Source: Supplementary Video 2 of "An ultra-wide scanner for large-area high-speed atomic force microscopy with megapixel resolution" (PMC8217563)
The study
The authors build a wide-range, flexure-based sample scanner for high-speed atomic force microscopy (HS-AFM) and test its speed, range and resolution on calibration gratings, protein assemblies, lipid membranes and living cells.

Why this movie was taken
It is part of the scanner's speed tests in small scan frames on a soft sample. No cells are present: the specimen is DOPC:DOPS (4:1) small lipid vesicles and planar bilayers in buffer (150 mM NaCl, 20 mM HEPES, pH 7.4), at tapping mode. There is no fluorescence; colour codes surface height (full depth 35 nm, brighter is higher). Columns, left to right: 100, 200, 300, 375, 500 Hz and 1 kHz line rate, labelled 0.5, 1, 2, 3, 5 and 10 frames/s. Top row: raw data; bottom row: the same data processed. The 100-500 Hz columns show the same location (1 x 1 µm); the 1 kHz column is a different location (0.5 x 0.5 µm). Each column has its own clock in seconds, from 0 to about 24-26 s (1 kHz: last shown 11.9 s). No hysteresis compensation.

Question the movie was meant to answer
How do image quality and the appearance of the soft lipid sample compare across line rates, before and after processing?

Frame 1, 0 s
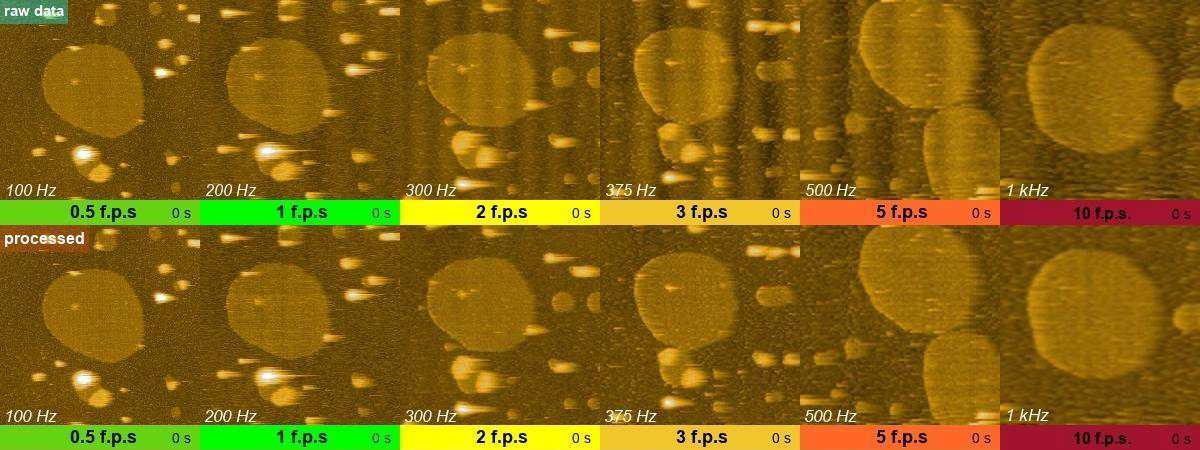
The specimen is a cell-free model membrane. DOPC is zwitterionic and DOPS anionic, and both have unsaturated tails that keep the bilayer fluid at room temperature. In such preparations, vesicles typically adsorb to a solid support (probably mica here), flatten and rupture into planar patches roughly 4-5 nm thick, while 150 mM salt screens much of the DOPS charge. The test is whether this soft, weakly held material can be tapped at ever higher line rates without being blurred, displaced or ruptured.

Both stages appear to coexist. A broad, even plateau, about half a micrometre across in the slower 1 µm scans, is a planar bilayer patch; its smooth, rounded rim fits a fluid membrane whose edge tension minimises perimeter. The small, taller bodies around it are probably unruptured vesicles. One of them, beside the patch at 100 and 200 Hz, is missing at 300 Hz, where a low disc about 115 nm across lies nearby: probably a vesicle of roughly 60 nm that collapsed between recordings. One-sided tails reflect the tip losing contact behind tall objects. Near the turning edge of the 300 and 375 Hz scans, every body appears twice, mirrored about one line, because the tip retraces it while reversing; the paired discs there are one disc, not two in contact.

At 500 Hz, two large patches meet along some 70 nm of rim but keep separate outlines and a shallow seam. The slower columns lack the second patch, suggesting rearrangement between recordings or a shifted field. The 1 kHz patch, elsewhere, remains continuous.

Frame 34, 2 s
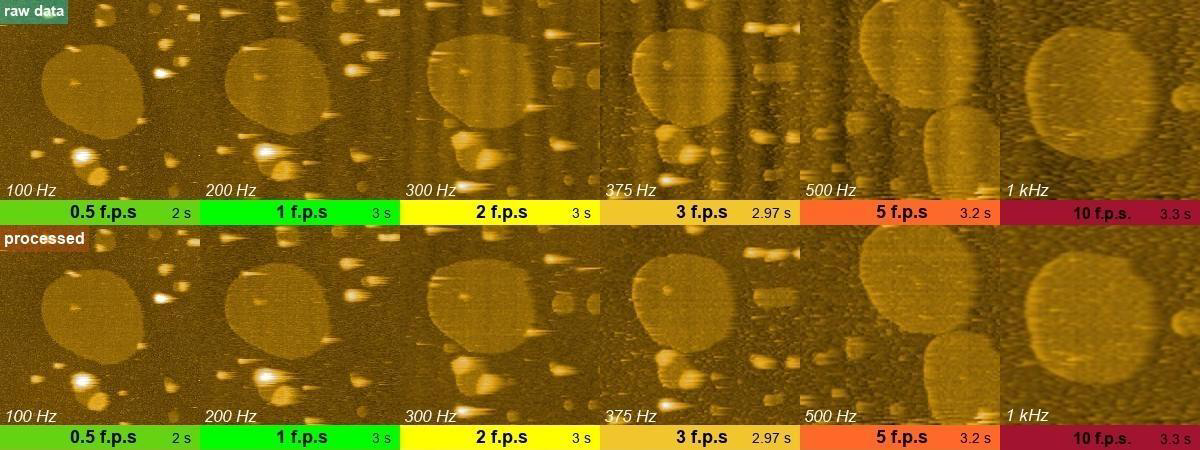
The bilayer patches hold their outlines over these 2-3 s, so the lipid stays in place even under repeated tapping. This does not mean the molecules are still: in comparable supported fluid bilayers, lipids diffuse at around 1 µm²/s or somewhat faster or slower, so they could mix across a patch in this time without changing its height or edge. The small bump on the main patch keeps its position at 100-375 Hz, suggesting something pinned, perhaps a trapped vesicle or a lump beneath the membrane.

At 500 Hz, the neighbouring patches still do not merge. A thin gap, charge repulsion or friction with the support could keep their edges apart.

The 1 kHz patch shows short streaks and slight rim jitter that change between frames, without lasting holes or net spreading. Brief tip-tracking errors probably explain most of this, though loosely bound lipid moving under the tip is possible.

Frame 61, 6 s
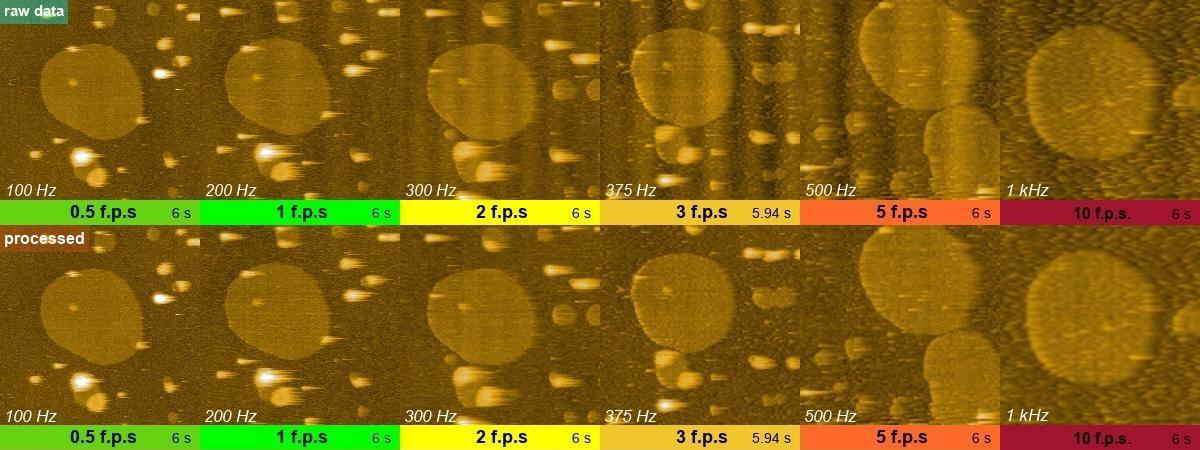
A small tall body, probably an unruptured vesicle, leaves the rim of the main patch in the 300 Hz scan, and the bilayer beside it survives. It sits stably at the rim until 4 s. At 4.5 s it breaks into streaks spread over many scan lines along that edge, as expected if it shifts between successive passes of the tip. At 5 s streaks lie on the patch itself, at 5.5 s only a faint spot remains near the rim, and by 6 s the patch is smooth.

The tip probably dislodged it, though spontaneous detachment is possible. It may have been swept into the buffer or have fused with the patch; a 30 nm vesicle would add only about 1-2% to the patch area, too little to see. The 375 Hz scan also lacks this body, consistent with lasting loss if recorded later.

The earlier statement that lipid stays in place therefore holds for the patches, not for every vesicle. The pinned bump and the patches at other rates persist.

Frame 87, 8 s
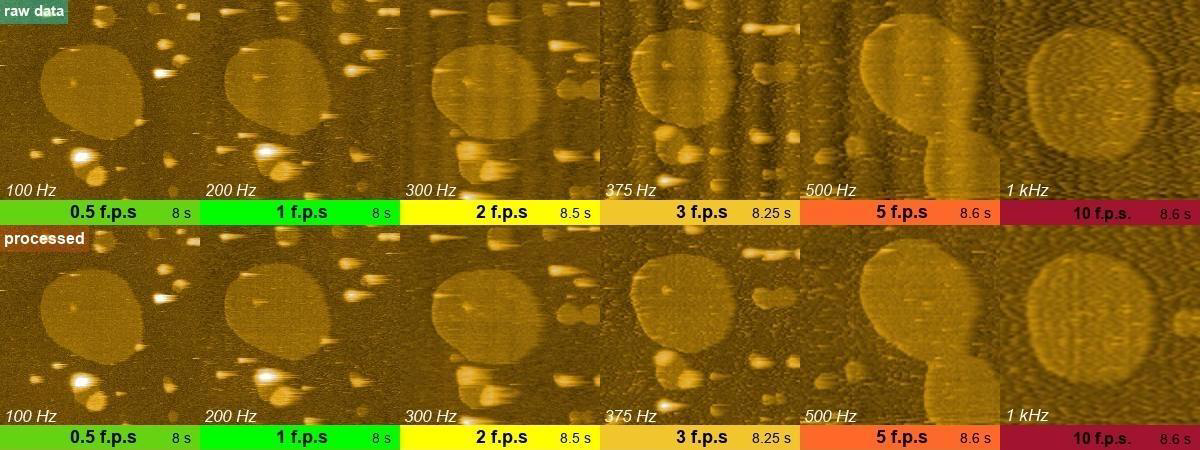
Two neighbouring bilayer patches fuse in the 500 Hz scan, so the barrier suggested earlier was only temporary. Their rims had met along roughly 70 nm with a shallow seam for more than 7 s; between 7.4 and 7.6 s the seam gives way and the bridge widens to about 120 nm, reaching 180 nm by 8.2 s and 190 nm by 8.6 s. Once two fluid bilayer edges join, lipids can flow into a shared sheet, and edge tension widens the neck because this shortens the exposed rim. The slowing growth suggests that friction with the support resists rounding into one disc. Thermal edge fluctuations or the tip could have closed the last gap: on sparsely covered mica, repeated scanning drags DOPC together into larger patches [PMC3588056]. The patches and nearby small bodies shift together by about 80 nm, so field drift, rather than patch migration, explains that movement.

The low disc beside the main patch at 300 Hz is not fusing with a neighbour. Its apparent partner is its own mirror image from the tip's turning point, and the two images overlap from 8 s because the field slides 15 nm or so toward that edge. The 1 kHz patch stays intact; its bands are probably scanner vibration, since ripples also cross the bare support.

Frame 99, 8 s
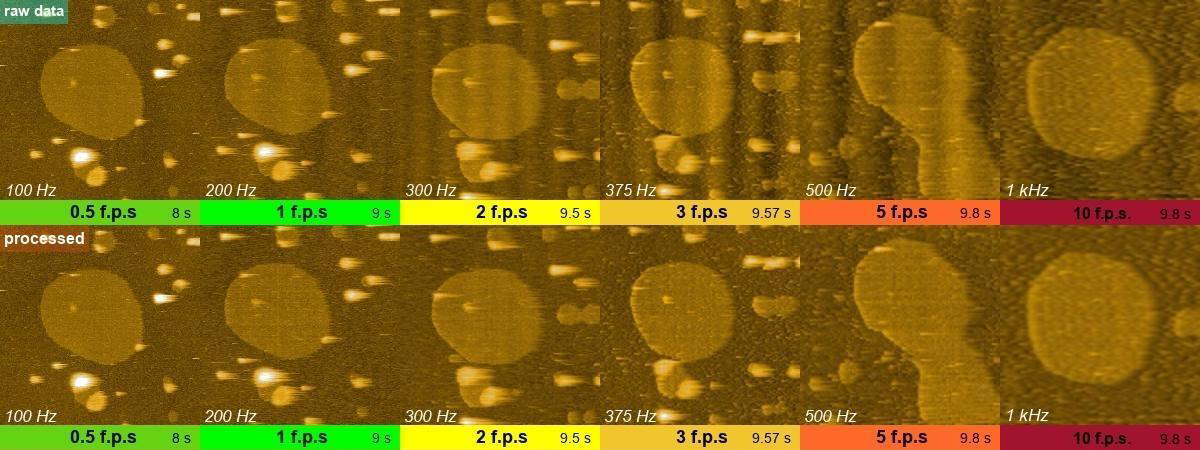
The fused bilayer keeps relaxing toward a shape with less exposed rim. Lipid is probably flowing into the neck from both lobes, as the 500 Hz scan shows: between 8.6 and 9.8 s the waist broadens, very roughly from 0.2 to 0.3 µm, and the sharp notches smooth into shallow curves. The change is gradual and the two lobes remain distinct. With edge tension alone, a free membrane of this size would be expected to round up in much less than a second, so drag or pinning at the support probably sets the pace.

The double-lobed outlines near the turning edge at 300 and 375 Hz stay as they were. Each is one disc overlapping its mirror image, so their unchanging waists say nothing about resistance to rounding.

The 1 kHz patch loses most of its banding without changing its outline, supporting vibration as the cause. The patches at 100-375 Hz are unchanged.

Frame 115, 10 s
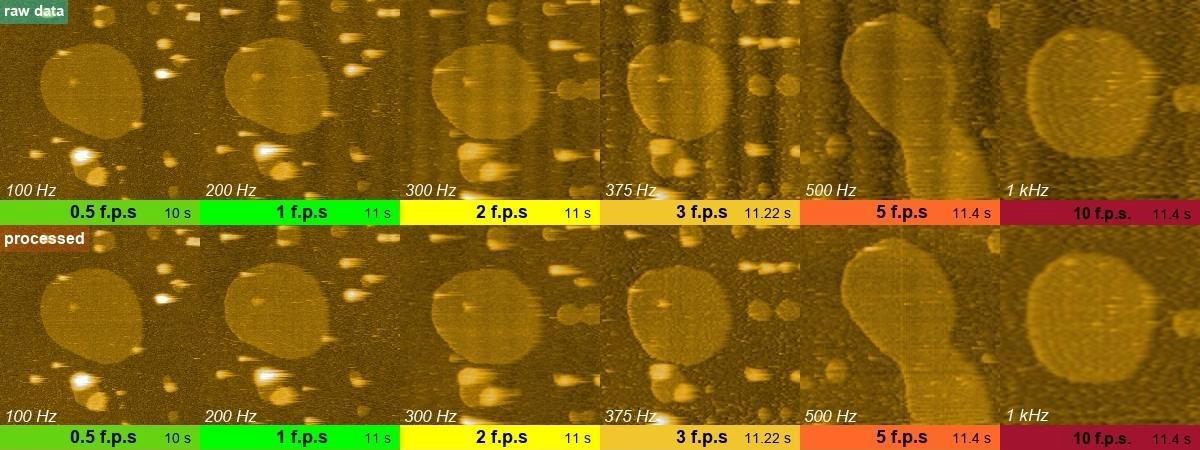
The fused bilayer at 500 Hz goes on relaxing, but more slowly. Its neck stays continuous and, measured along the scan lines, broadens only from about 0.34 to 0.36 µm between 9.8 and 11.4 s, while its left flank comes to run more smoothly from one lobe into the other. Lipid is probably still flowing into the concave parts of the rim, where edge tension pulls outward, and drag or pinning at the support would explain the falling rate. Over the same seconds the sheet and the small bodies around it shift sideways together by about 60 nm, which fits field drift and brings more of the second lobe's far flank into view.

At 375 Hz the apparent dumbbell parts into two rounded bodies at 11.2 s, but no membrane divides. The main patch jumps about 15 nm away from the turning edge at that moment, and the disc moves with it while its mirror image moves the opposite way, leaving their midpoint fixed. This is what one disc traced twice by a reversing tip would do. Dividing a fused bilayer would instead require new exposed rim. The patches at 100-375 Hz and 1 kHz remain intact.

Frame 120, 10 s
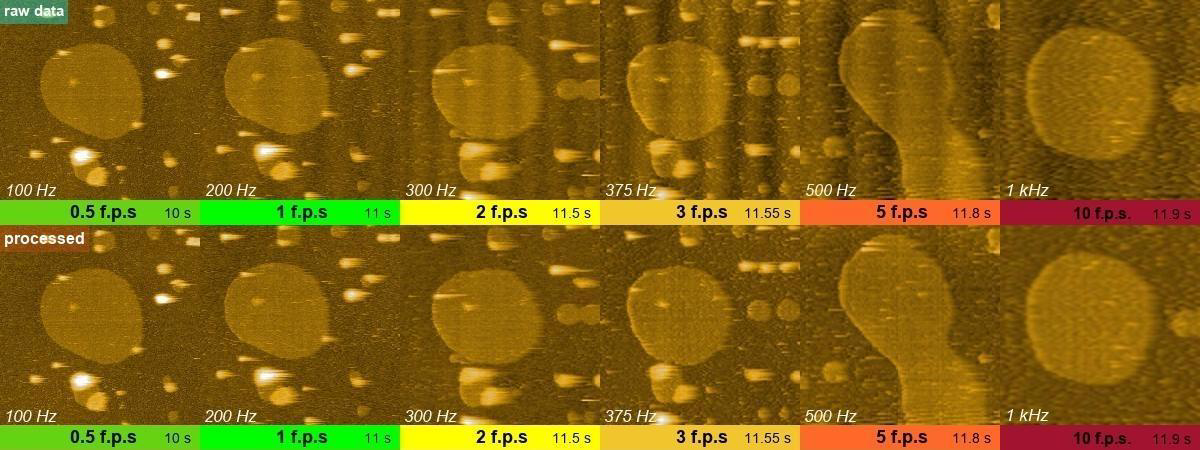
The bilayer patches are essentially unchanged over this half second, so they sit in a slowly evolving, support-held state. The disc and its mirror image at 375 Hz stay apart at 11.55 s, and those at 300 Hz stay overlapped, as expected with no further sideways shift of either field.

The fused patch at 500 Hz keeps its broad neck and two lobes, with no measurable further widening by 11.8 s. Any relaxation is now too slow to see in two scans, as friction or pinning at the support would predict.

The 1 kHz patch stays continuous to 11.9 s, after roughly 120 scans. Its streaks and slight rim distortions come and go between successive scans, so they probably reflect imperfect tip tracking rather than lipid loss. Tapping at this rate has not visibly torn or eroded the membrane.

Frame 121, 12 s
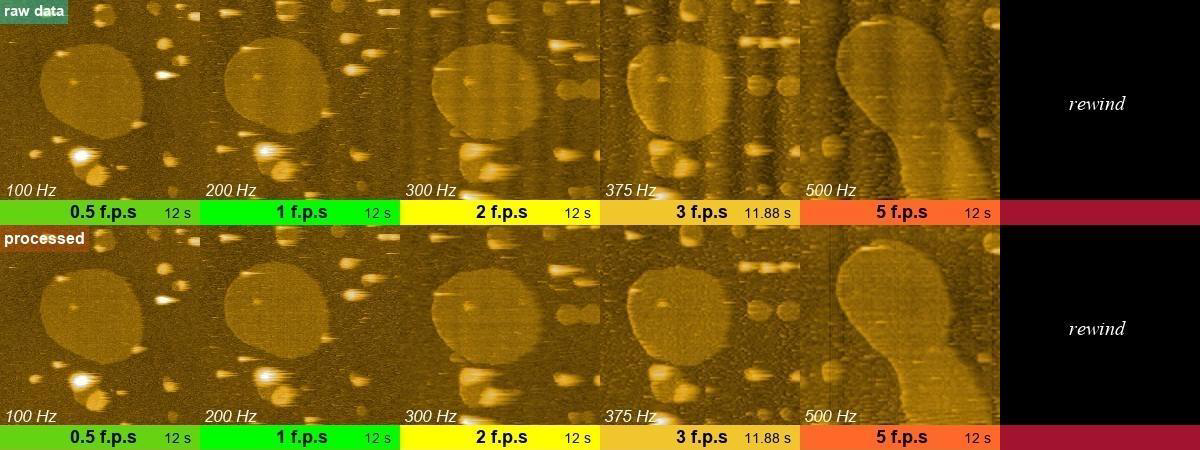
The lipid has not visibly changed over this short interval, so the bilayer patches at 100-500 Hz remain held on the support in the same slowly evolving state. The main patch keeps its smooth rim and pinned bump in the slower scans, and a streak across its edge at 300 Hz is gone by the next scan, which fits a brief tip-tracking error rather than lipid leaving.

At 500 Hz the fused patch stays one continuous sheet with a broad neck and two lobes. The single scan from 11.8 to 12 s is too short to show further relaxation at the slow pace seen since fusion. The low disc beside the main patch at 300 and 375 Hz is unchanged, with its mirror image overlapping it in one scan and clear of it in the other.

The 1 kHz patch has not been lost: its recording has ended and is marked for rewind. If it replays, those scans will show the same 11.9 s again, not longer survival under fast tapping.

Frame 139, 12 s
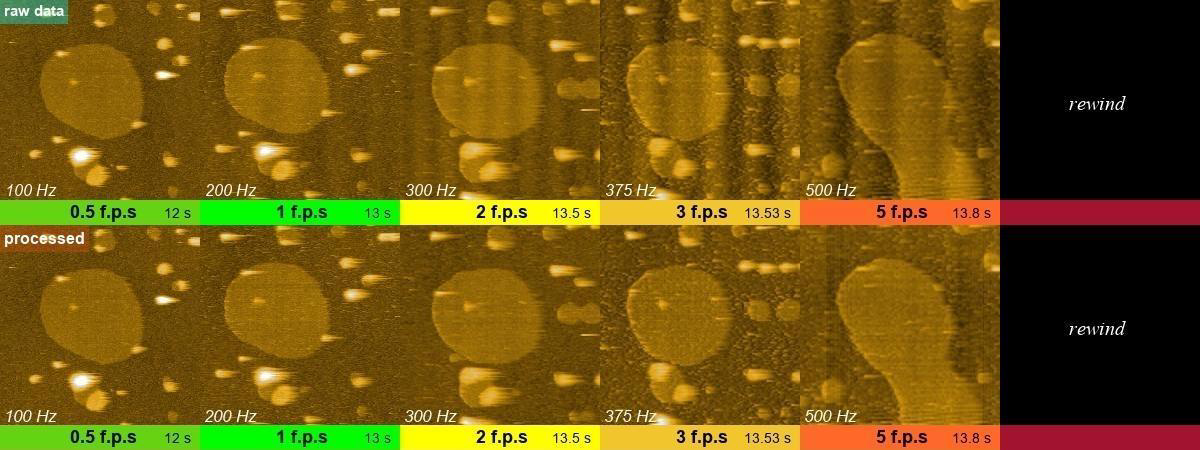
The bilayer patches stay in their slowly evolving, support-held state, and the fused patch at 500 Hz remains one continuous sheet. Its left flank still runs smoothly into the neck and a shallow concavity persists on the right, so edge tension has not rounded it into a disc more than 5 s after fusion. This supports drag or pinning as the limit on lipid flow. The patch and the small bodies around it move together by roughly 80-100 nm, which fits field drift rather than sliding of the membrane. Because the drift carries the second lobe further out of view, slight relaxation there could be missed. The small tall body on the upper rim moves with the patch, so it is probably anchored there.

The low disc and its mirror image at 300 and 375 Hz keep their spacing, as expected while those fields stay still. The grainier 375 Hz scans leave the main patch and its bump intact, suggesting tracking noise rather than membrane damage. The 100 Hz column adds no new scan.

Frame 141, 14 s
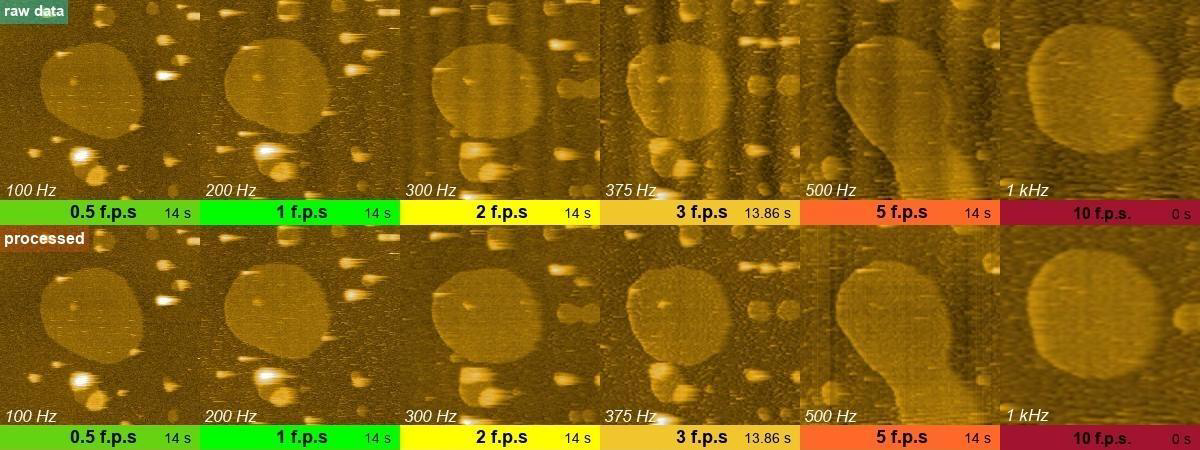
The lipid shows no new rearrangement in the continuing scans. The 500 Hz column advances only one scan, from 13.8 to 14 s, and its fused patch keeps its broad neck and shallow flank, so any further relaxation stays below what one scan can show. The main patch keeps its outline and pinned bump at 100-375 Hz, and the low disc beside it at 300 and 375 Hz is unchanged.

The 1 kHz patch reappears at its own 0 s, which confirms a replay, so it says nothing new about survival under tapping. This starting state is still informative: the patch, roughly a third of a micrometre across, is nearly circular, the shape edge tension favours, whereas the recently fused sheet at 500 Hz is still two-lobed. Its right rim looks softer than its left, probably because the tip is slow to follow the step down, not because the bilayer thins there.

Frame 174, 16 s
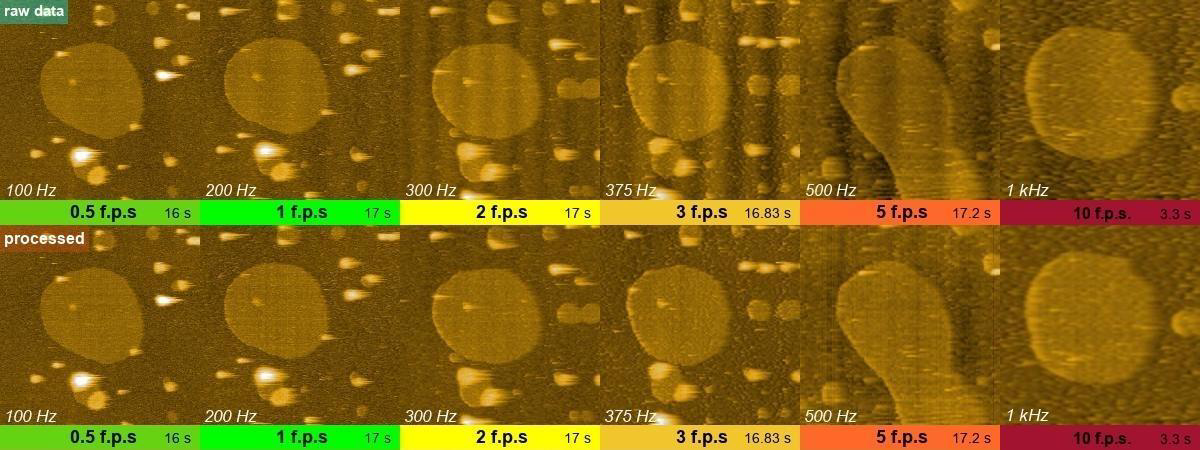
The supported lipid stays in its slowly evolving state, with no new fusion, detachment or rupture over about 3 s. At 500 Hz the fused patch is still one continuous sheet with a broad neck and a shallow concavity on its right flank at 17.2 s, nearly 10 s after fusion. The neck widens by no more than about 5% while the field stands still. Edge tension still favours a disc, so the lack of clear rounding again points to drag or pinning at the support, although the second lobe is cut off by the scan edge. The main patch keeps its pinned bump at 100-375 Hz, and the low disc beside it at 300 and 375 Hz does not change.

The replayed 1 kHz scans show streaks inside the patch and brief flattening or notching of its right rim. These change place between scans and leave no holes, so they probably reflect imperfect tip tracking more than membrane damage. A small lipid body beside the patch stays separate from it.

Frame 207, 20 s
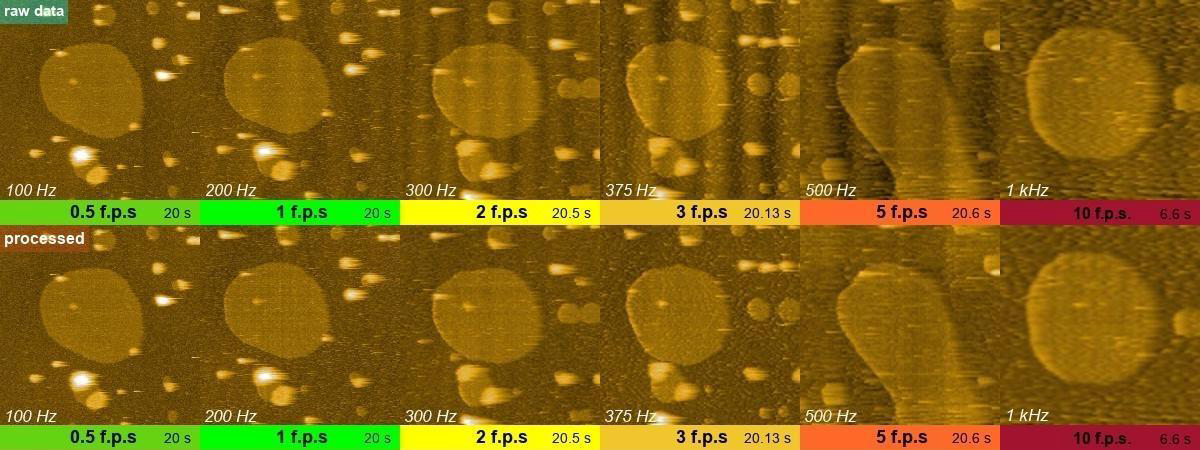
The lower neck of the fused bilayer at 500 Hz changes shape abruptly, not by steady creep. Between about 17.8 and 18.6 s its right flank moves outward by some 65 nm, turning a concave rim nearly straight, and then stays put to 20.6 s. The left flank and the widest part of the upper lobe hold within about 10 nm. Edge tension pulls outward on a concave rim, so lipid may have filled the neck in one step as a pinned edge let go. Tip tracking is the main alternative: in the same scans a taller body on the other side of the neck acquires a longer tail, streaks increase, and the displaced rim looks blurred. The upper lobe's sharp, unmoved rim argues against a tracking lag affecting the whole image, but not against one confined to those scan lines. With a clear taper still present some 13 s after fusion, drag or pinning remains the better explanation for the overall slow pace.

Elsewhere the lipid is stable: the main patch keeps its outline and pinned bump at 100-375 Hz. Brief streaks at the rims do not persist. The replayed 1 kHz patch returns to a nearly circular outline after transient flattening, consistent with tracking error rather than lipid loss.

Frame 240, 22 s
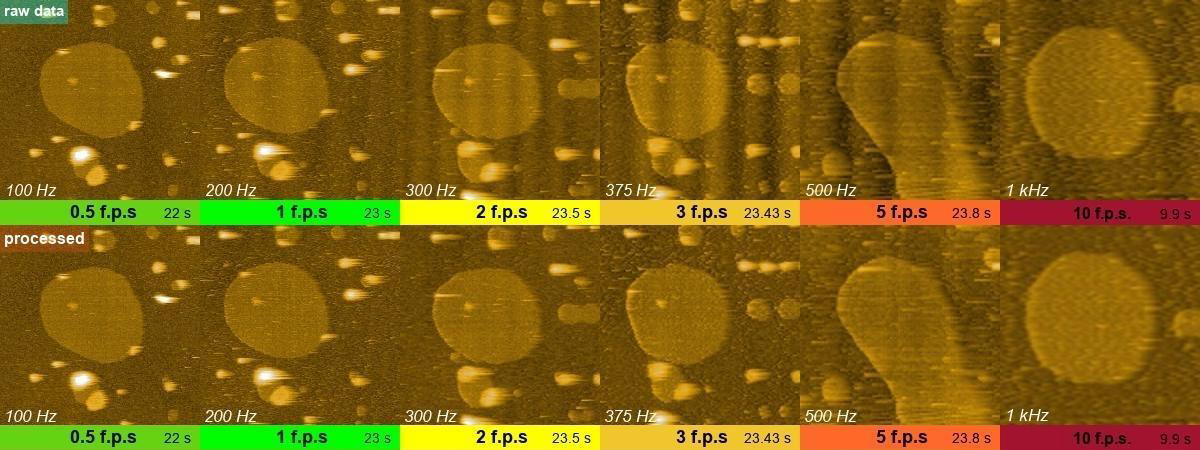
The supported lipid stays in its slowly evolving state, with no clear new fusion, detachment or rupture over about 3 s. At 500 Hz the fused patch is still one sheet, and its tapered shape more than 16 s after fusion again points to drag or pinning slowing the edge-tension-driven rounding. Its right flank mostly keeps the position it took near 18.5 s, so lipid is not visibly continuing to fill the neck. It looks slightly broader again at 23.6-23.8 s, but its rim is streaked where the tip follows the downward step, and a field shift then beginning may be bringing more of the second lobe into view.

The main patch and its pinned bump persist at 100-375 Hz, and the low disc beside it at 300 and 375 Hz is unchanged. The replayed 1 kHz patch again flattens briefly, then looks nearly circular by 9.9 s, without a lasting hole.

